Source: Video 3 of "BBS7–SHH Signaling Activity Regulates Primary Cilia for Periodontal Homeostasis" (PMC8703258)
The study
The authors compare human periodontal ligament (PDL, the tissue holding a tooth in its socket) from teeth with and without biting contact, and test in cultured cells what the ciliary-trafficking gene BBS7 and Sonic hedgehog signalling do.

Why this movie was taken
It is the Y-27632 (ROCK inhibitor) group of a wound-healing assay, filmed for comparison with a control group and a BBS7-knockdown group in separate movies. Primary human PDL cells were grown to a confluent monolayer and scratched with a 200 µL pipette tip. Green is GFP fluorescence in the cells (lentivirally transduced cells carry Turbo GFP; the paper does not detail the labelling of this group); the dark vertical band at the start is the scratch. Single panel, confocal, 10x objective, 37°C and 5% CO2. Frames are 15 min apart; the printed clock runs from 0 to 2 days 30 min 50 s (about 48.5 h). Scale bar 500 µm. Drug concentration is not stated.

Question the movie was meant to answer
How do PDL cells treated with Y-27632 behave around a scratch over two days, and how does the scratched area change, if at all?

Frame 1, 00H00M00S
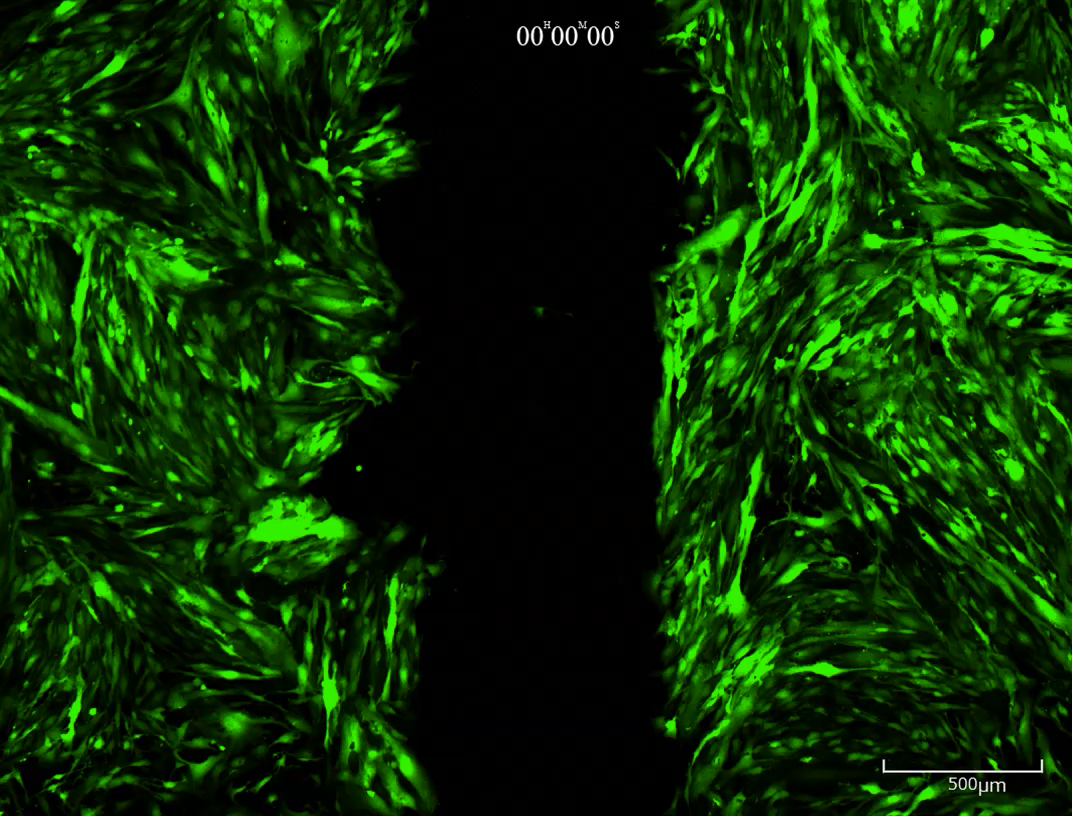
Periodontal ligament cells are fibroblast-like cells that in the body build and remodel the collagen anchoring a tooth root to bone. In culture they pack into a confluent sheet of spindle cells aligned in local swirling domains, as GFP filling their cytoplasm shows here, with brightness probably varying with expression level and cell thickness. A scratch removes neighbours, so cells at the margin lose contact inhibition on one side. Fibroblasts typically respond by polarising, pushing out Rac- and Arp2/3-driven lamellipodia, adhering, and pulling their rear forward by actomyosin contraction. RhoA–ROCK drives that last step by raising myosin light chain phosphorylation and stabilising stress fibres and focal adhesions. Y-27632 blocks ROCK, so the movie tests whether low contractility frees cells to spread or leaves them unable to retract their tails. In other fibroblasts, inhibition often gives long, thin, trailing processes, and closure can speed up or slow down.

At time zero the wound is fresh: the gap, about 790 µm wide and up to roughly 970 µm at a notch, is almost empty of cells. The left margin is ragged where the tip probably tore out extra cells; along the right margin many cells lie parallel to the cut. No advance can be judged yet, and cells still look like ordinary spindles, without an obvious drug phenotype.

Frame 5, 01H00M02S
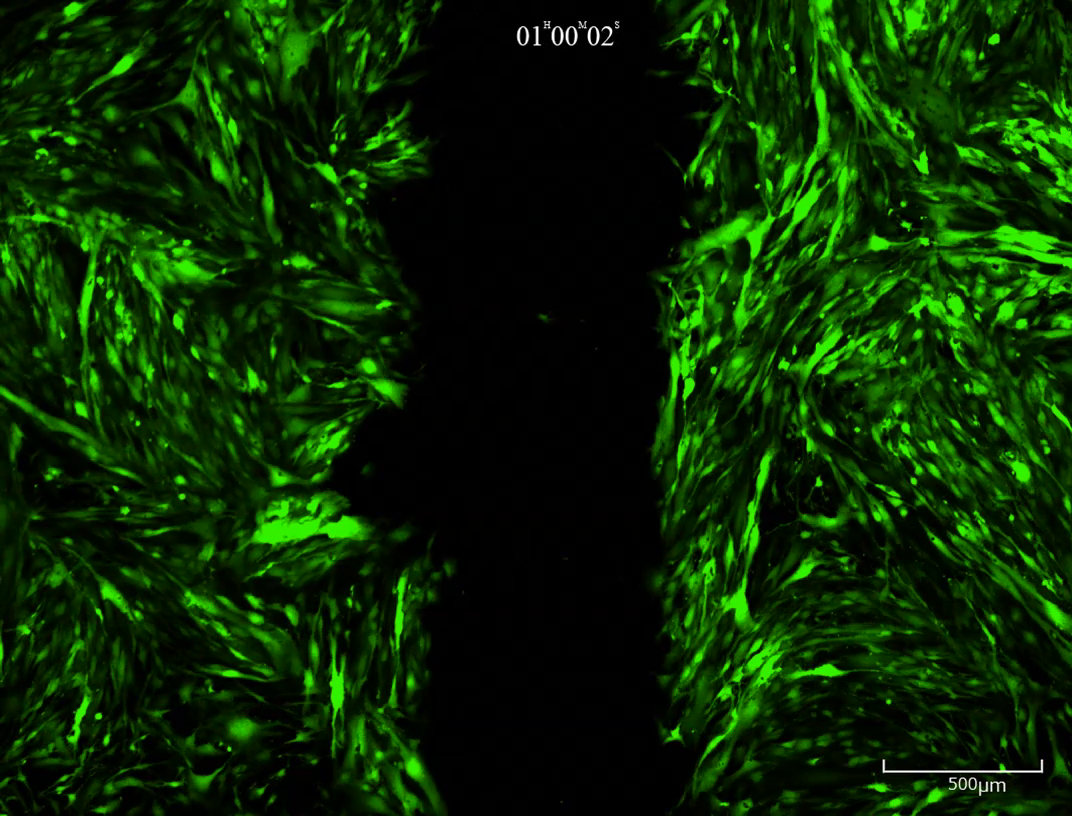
The sheet is in the early, slow phase of its wound response: a few margin cells reach outward, but they have hardly migrated into the gap. The whole field shifts by about 20 µm during this hour. Once that is discounted, the left margin has gained roughly 10 µm on average, with up to about 25 µm at the upper cells, and the right margin less than 10 µm. The deep notch stays open.

On the right, margin cells still lie mostly along the cut, and one or two send narrow arms outward. The dark spaces between them were already present at time zero, and the GFP signal dims by about a tenth, so slightly slimmer-looking bodies are weak evidence for lost ROCK-driven tension. If the inhibitor is already loosening stress fibres and adhesions, it has not yet changed cell shape much; ordinary edge repolarisation would look the same. Behind the margin, the swirling domains keep their alignment, so the monolayer has not visibly come apart.

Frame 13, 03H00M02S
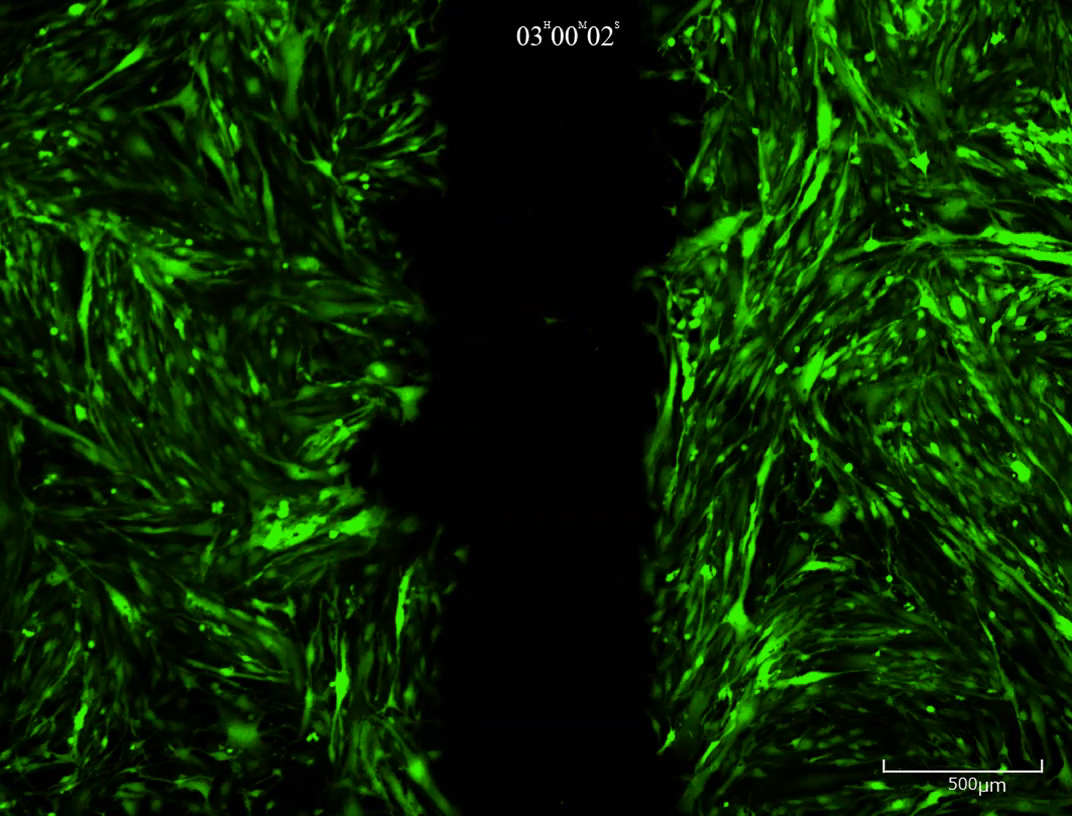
The margin cells have now begun real migration, though still as a sheet edge rather than as free cells. Landmarks deeper in the monolayer hold their places, so the advance is no longer mainly drift. Much of the left margin has moved forward by roughly 40–60 µm and the right by about 30 µm, taking around a tenth off the gap at mid-height. Leading-edge protrusion and adhesion therefore still work with the inhibitor present, as expected if Rac and Arp2/3 drive them.

The upper left cluster has splayed into slim spindles fanning toward the wound, and cells are reaching past the notch's upper lip, so it stays open. Right-margin cells remain mostly parallel to the cut, which probably explains their slower start, although one has sent a curved process into the gap.

Farther back, more compact, rounded bodies stand out among thin extensions. Reduced tension could cause this, but cell rounding for division or stress could too. Domain alignment persists.

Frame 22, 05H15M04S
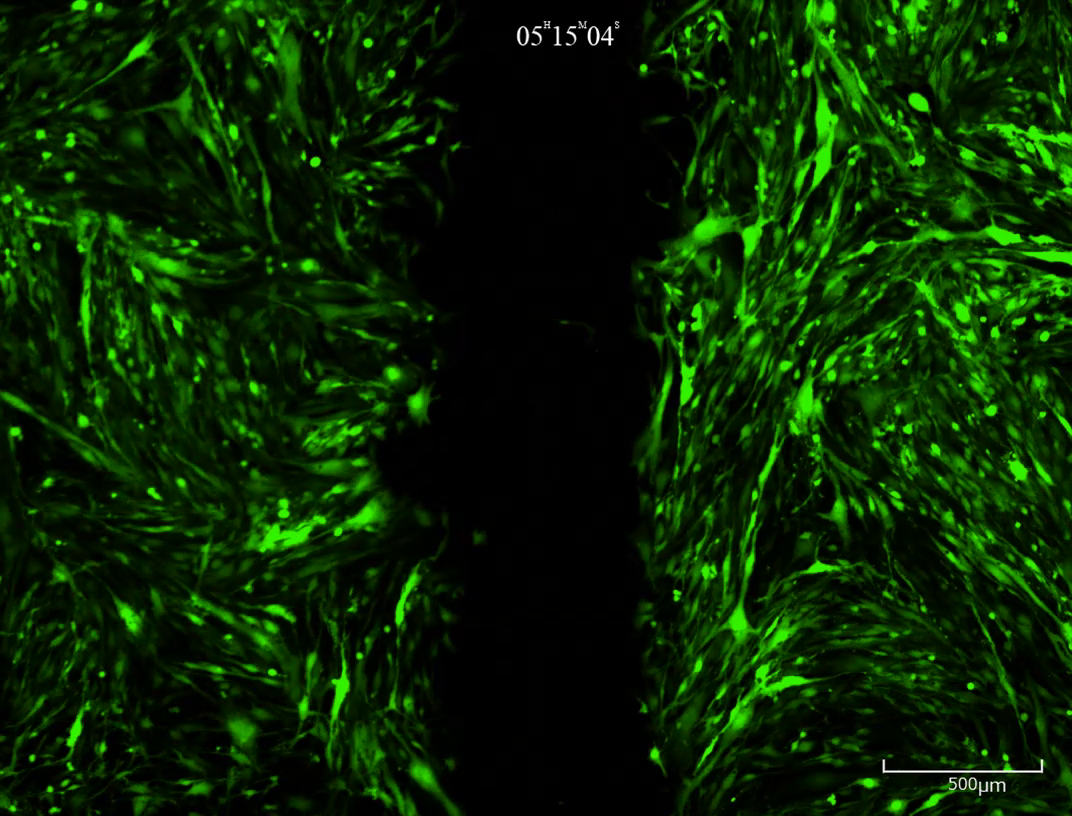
The wound edge keeps migrating, slowly and unevenly, with the left side still ahead. There the upper fan and the cells above the notch have moved roughly 30–50 µm further, and the notch floor is filling in, while deeper cells hold their places. The right edge has gained only about 10–25 µm. Its cells still lie largely along the cut, which supports orientation limiting their start. Separated bodies are pulling ahead of the upper left fan and below the notch, perhaps because lower contractility loosens cell–cell coupling. A faint, thin object within the gap lengthens and curves, probably a surviving cell extending a process.

Behind the right margin, a dark space beside a bright cell has widened, and another large cell now has a more spiky outline, both compatible with ROCK inhibition. Farther back, a spindle cell abruptly rounds up at the end. Mitotic entry is plausible, as is stress-related detachment; only division or loss would tell. The swirling domains remain intact.

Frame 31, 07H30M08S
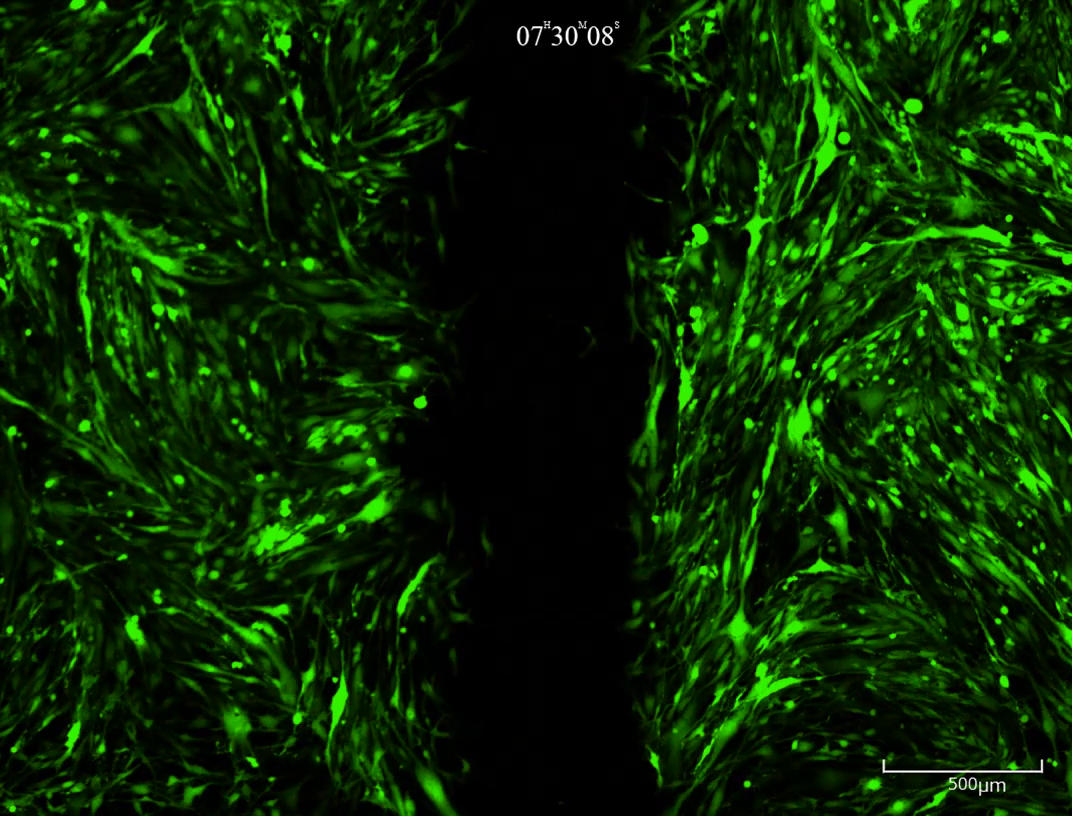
The wound edges keep advancing slowly, and the inhibitor has not stopped leading-edge protrusion. Cells are filling the left notch from its floor and lower side, while the right margin has moved perhaps 20–40 µm and sends thin processes into the gap, which is now about 600 µm wide.

The sharpest change is in single cells. The broad, bright cell near the right margin narrows, then between about 6 h 30 min and 6 h 45 min loses its connection to its neighbour and collapses into a compact body, which becomes lobed and leaves fragments behind. The dark space noted earlier was therefore probably this cell losing its attachments. A star-shaped cell at the notch's upper lip has also rounded into a smooth sphere, and it begins to elongate after about 7 h. Such collapse still needs some tension, so contractility is probably not abolished, whether through residual ROCK or other myosin kinases. Partial detachment, mitotic rounding and early death are all possible. Deep in the right sheet, an already compact cell stays single for over two hours, long for mitosis.

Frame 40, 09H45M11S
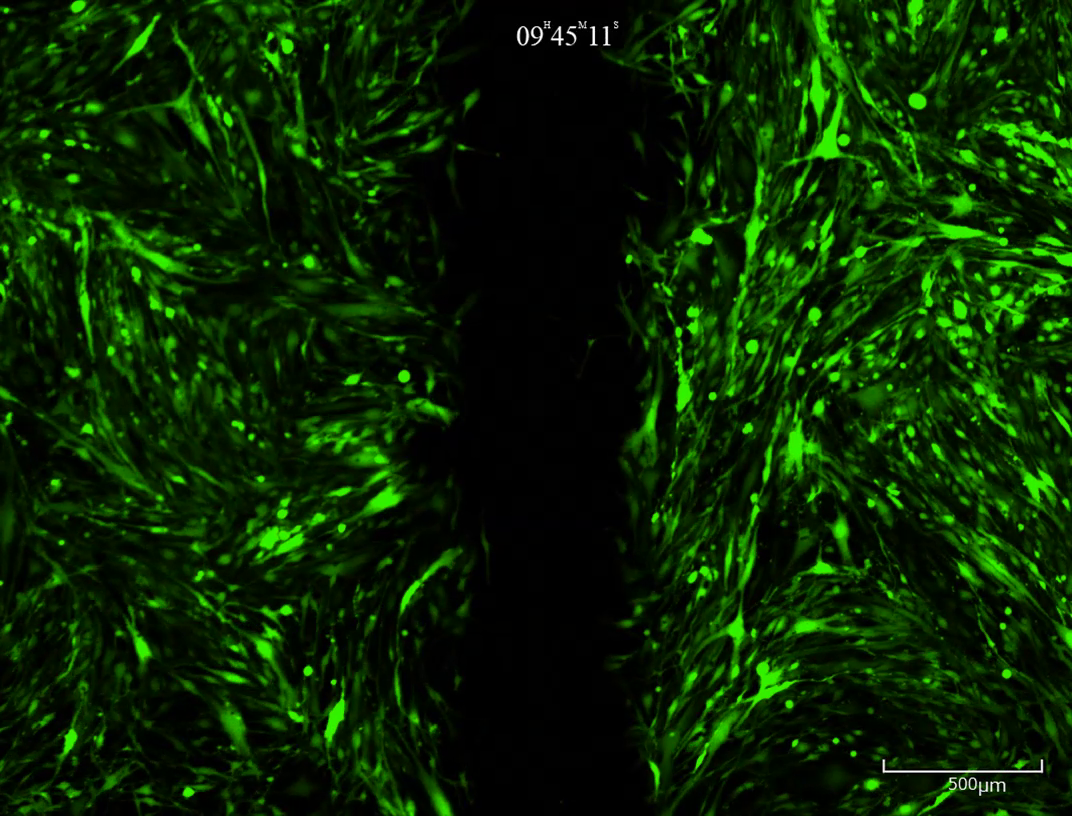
The cells are reshaping more than the sheet is advancing: margins gain only about 10–40 µm, mostly where the left notch fills and along the lower right edge. The compact cell near the right margin stretches an arm toward a bright neighbour by 8 h and holds it for about 45 minutes, then draws in again, turns knobbly near 9 h 30 min and ends compact. It is alive and can protrude, but it has not regained its spread shape.

The notch-lip cell instead appears to divide: it becomes lobed by about 8 h, spreads in several directions, and by 9 h 15 min has separated into a slender cell and a broader body facing the gap. A cleft in the broader body may mark a third daughter or an overlapping neighbour. In other cells, furrowing uses RhoA-driven myosin contraction, so enough contractility probably remains for division. A bright cell just behind it rounds up at about 8 h 30 min and stays spherical.

Deeper in the right sheet, a large bright cell frays into finger-like extensions, while another near the top grows opposing arms. Weak ROCK-driven tension would favour such branching, probably by letting several protrusions persist at once instead of one dominant front, which could also slow directed advance.

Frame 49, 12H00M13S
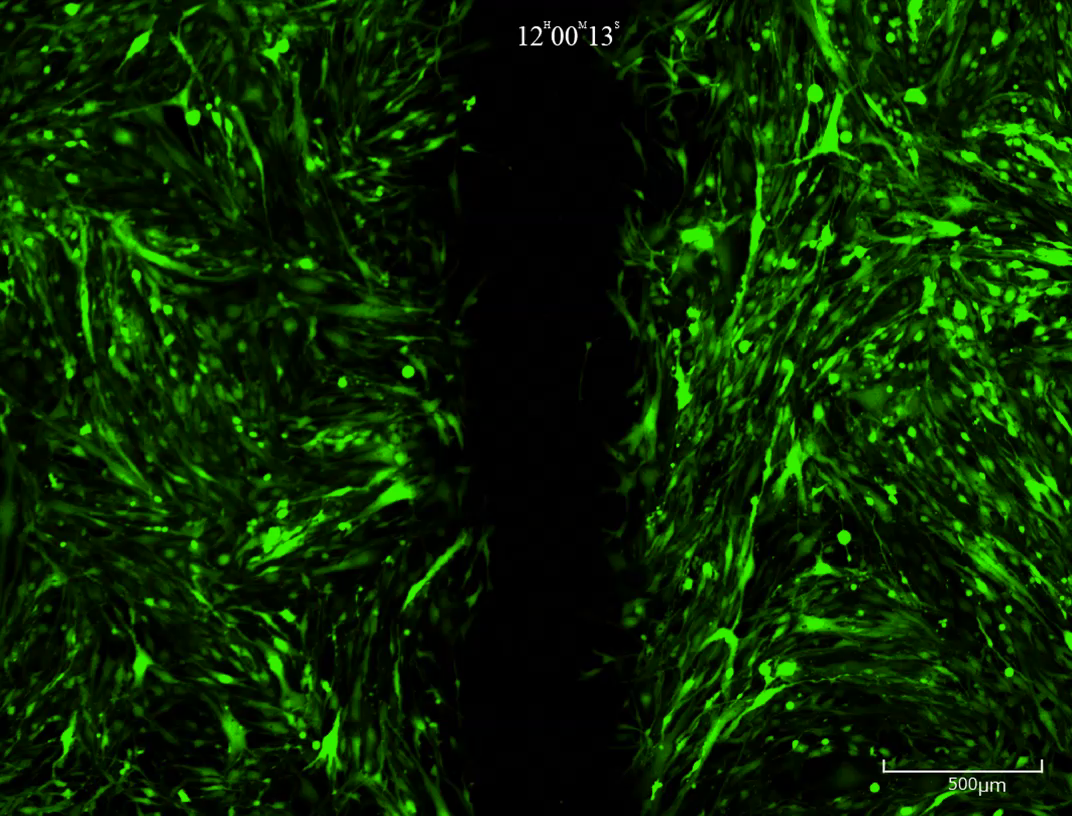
The wound edges are still advancing slowly while single cells round up and others recover. Each margin gains only about 10–40 µm: cells close much of the left notch, and a branched cell at the lower right reaches well ahead of its neighbours. Below the notch, a bright spindle straightens and shifts toward the gap, so an elongated cell can still move its whole body with ROCK inhibited.

The collapsed cell near the right margin broadens steadily from about 10 h and by 12 h is putting out short protrusions, so its collapse was reversible. At the upper left margin, a spindle rounds at about 11 h 30 min and is lobed by 12 h, a tempo that fits mitosis, though blebbing could look similar. Farther back, a bright arm or overlapping cell beside a paler star-shaped cell draws into a round body at about 11 h 30 min, while the star-shaped cell keeps its own arms. A cell behind the notch stays spherical throughout, long for mitosis, so arrest or weak attachment is likelier there. Rounding for mitosis normally needs RhoA–ROCK contractility, so rounding here again suggests that inhibition is partial or that other myosin kinases compensate.

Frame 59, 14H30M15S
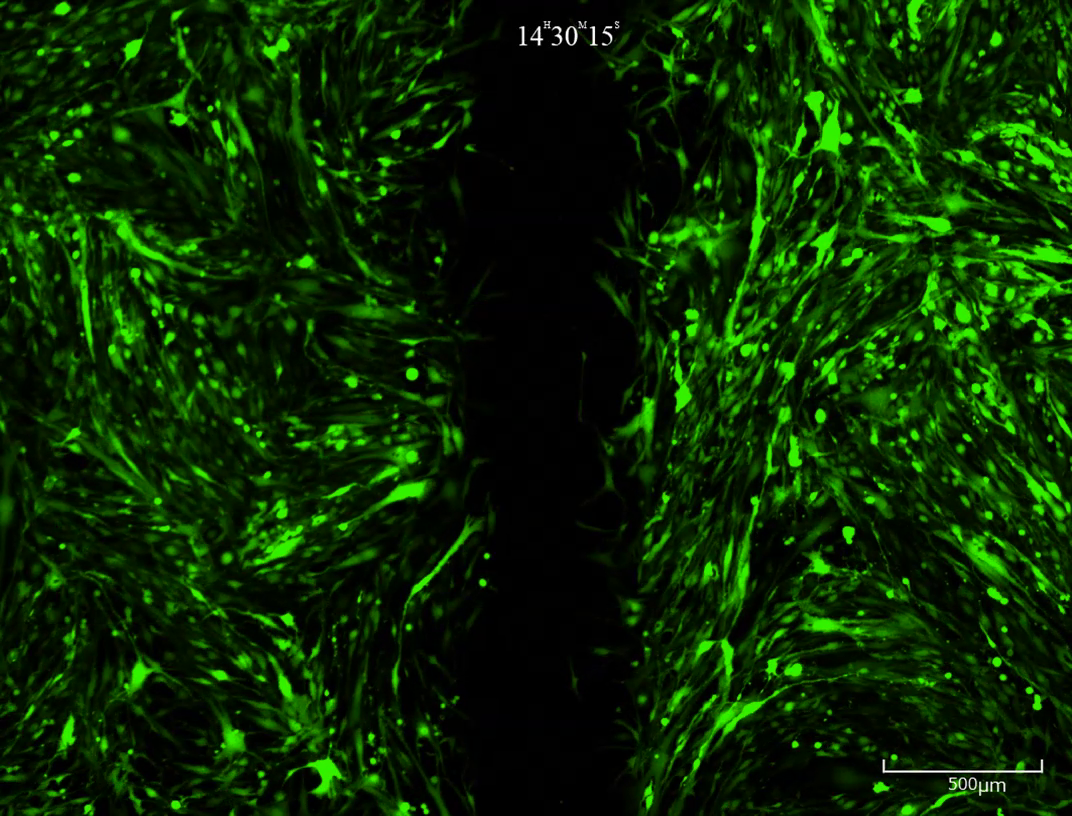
The two margins are still closing, now led by single cells, while deeper cells cycle between branched and compact shapes. On the right at mid-height, slim branched cells reach roughly 50–100 µm into the gap. A small spindle separates from the lower right margin and stands ahead alone. This fits ongoing protrusion with weak coupling to neighbours, probably from low contractility, although fibroblasts also scatter untreated. The left margin gains less.

The cell that collapsed near the right margin is broadly spread again by 13 h, and the lobed cell at the upper left margin re-spreads by then into what looks like two joined bodies, so division is likely for the second. In the right sheet, the large finger-bearing cell keeps its arms until about 12 h 45 min, then collapses to a narrow body within 30 minutes, leaving small bodies where arms had been. That weakens my idea that its branches simply persist. Remaining myosin tension could pull in poorly detached arms and break them; early death is also possible. Beside it, a smaller cell draws in its thin legs and is round by 14 h 30 min. Below the notch, two neighbouring cells round up separately, about half an hour apart, so they are not daughters of one division.

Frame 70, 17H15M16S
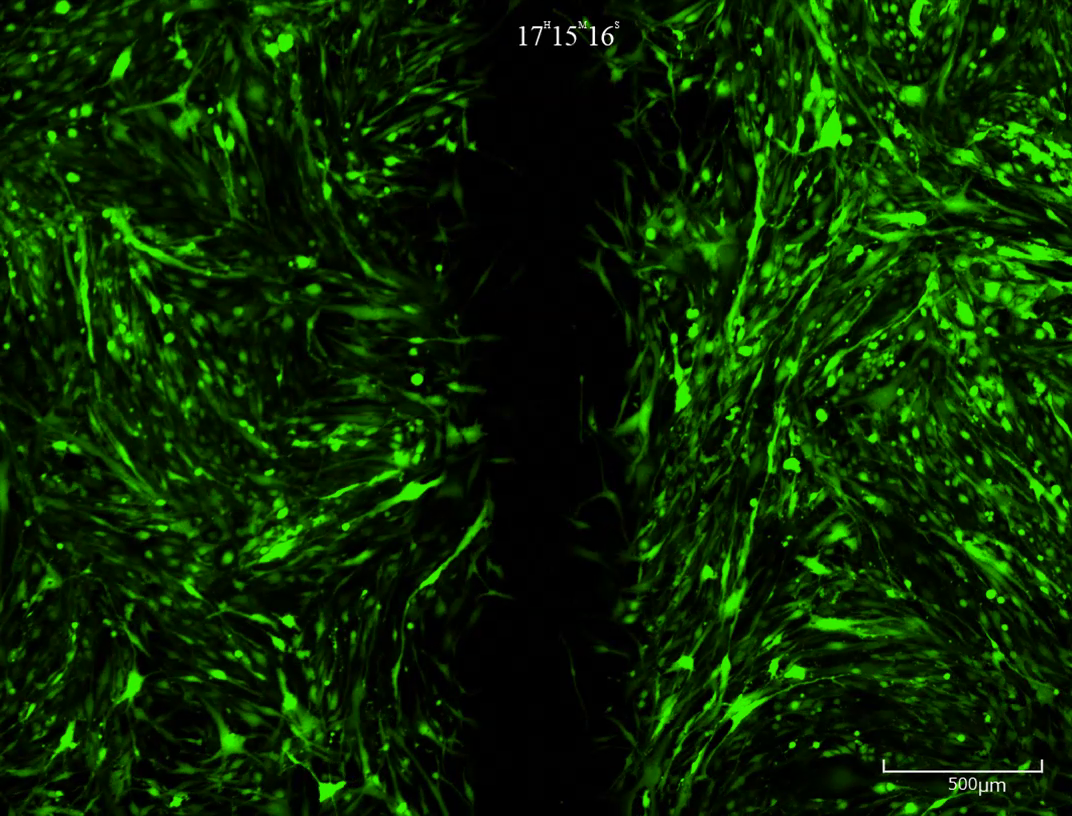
Migration continues at both margins, led by slim cells. On the left, cells at the old notch send processes roughly 50 µm or more toward the gap, while the bright spindle below moves its thick body about 25–30 µm and its tip further. On the right, upper margin cells reach perhaps another 50 µm, but the branched cell at mid-height hardly moves. A small, isolated spindle in the lower gap becomes long and thin. Protrusion there seems to outpace displacement of the body, as weak tail retraction under ROCK inhibition would predict.

The two round bodies below the notch become lobed at about 14 h 45 min to 15 h and within another half hour flatten into thin, spreading cells. Because each had rounded from a different cell, these are two separate recoveries or two separate divisions; the short round phase fits mitosis, but daughters cannot be told from neighbours. Deep in the right sheet, the former finger-bearing cell stays compact and lobed, and its small neighbour stays round.

Farther back on the right, a bright cell shifts its thick body toward the wound, perhaps 80–90 µm, and its blunt rear is drawn in with it. A whole rear can therefore still retract, probably by residual myosin activity.

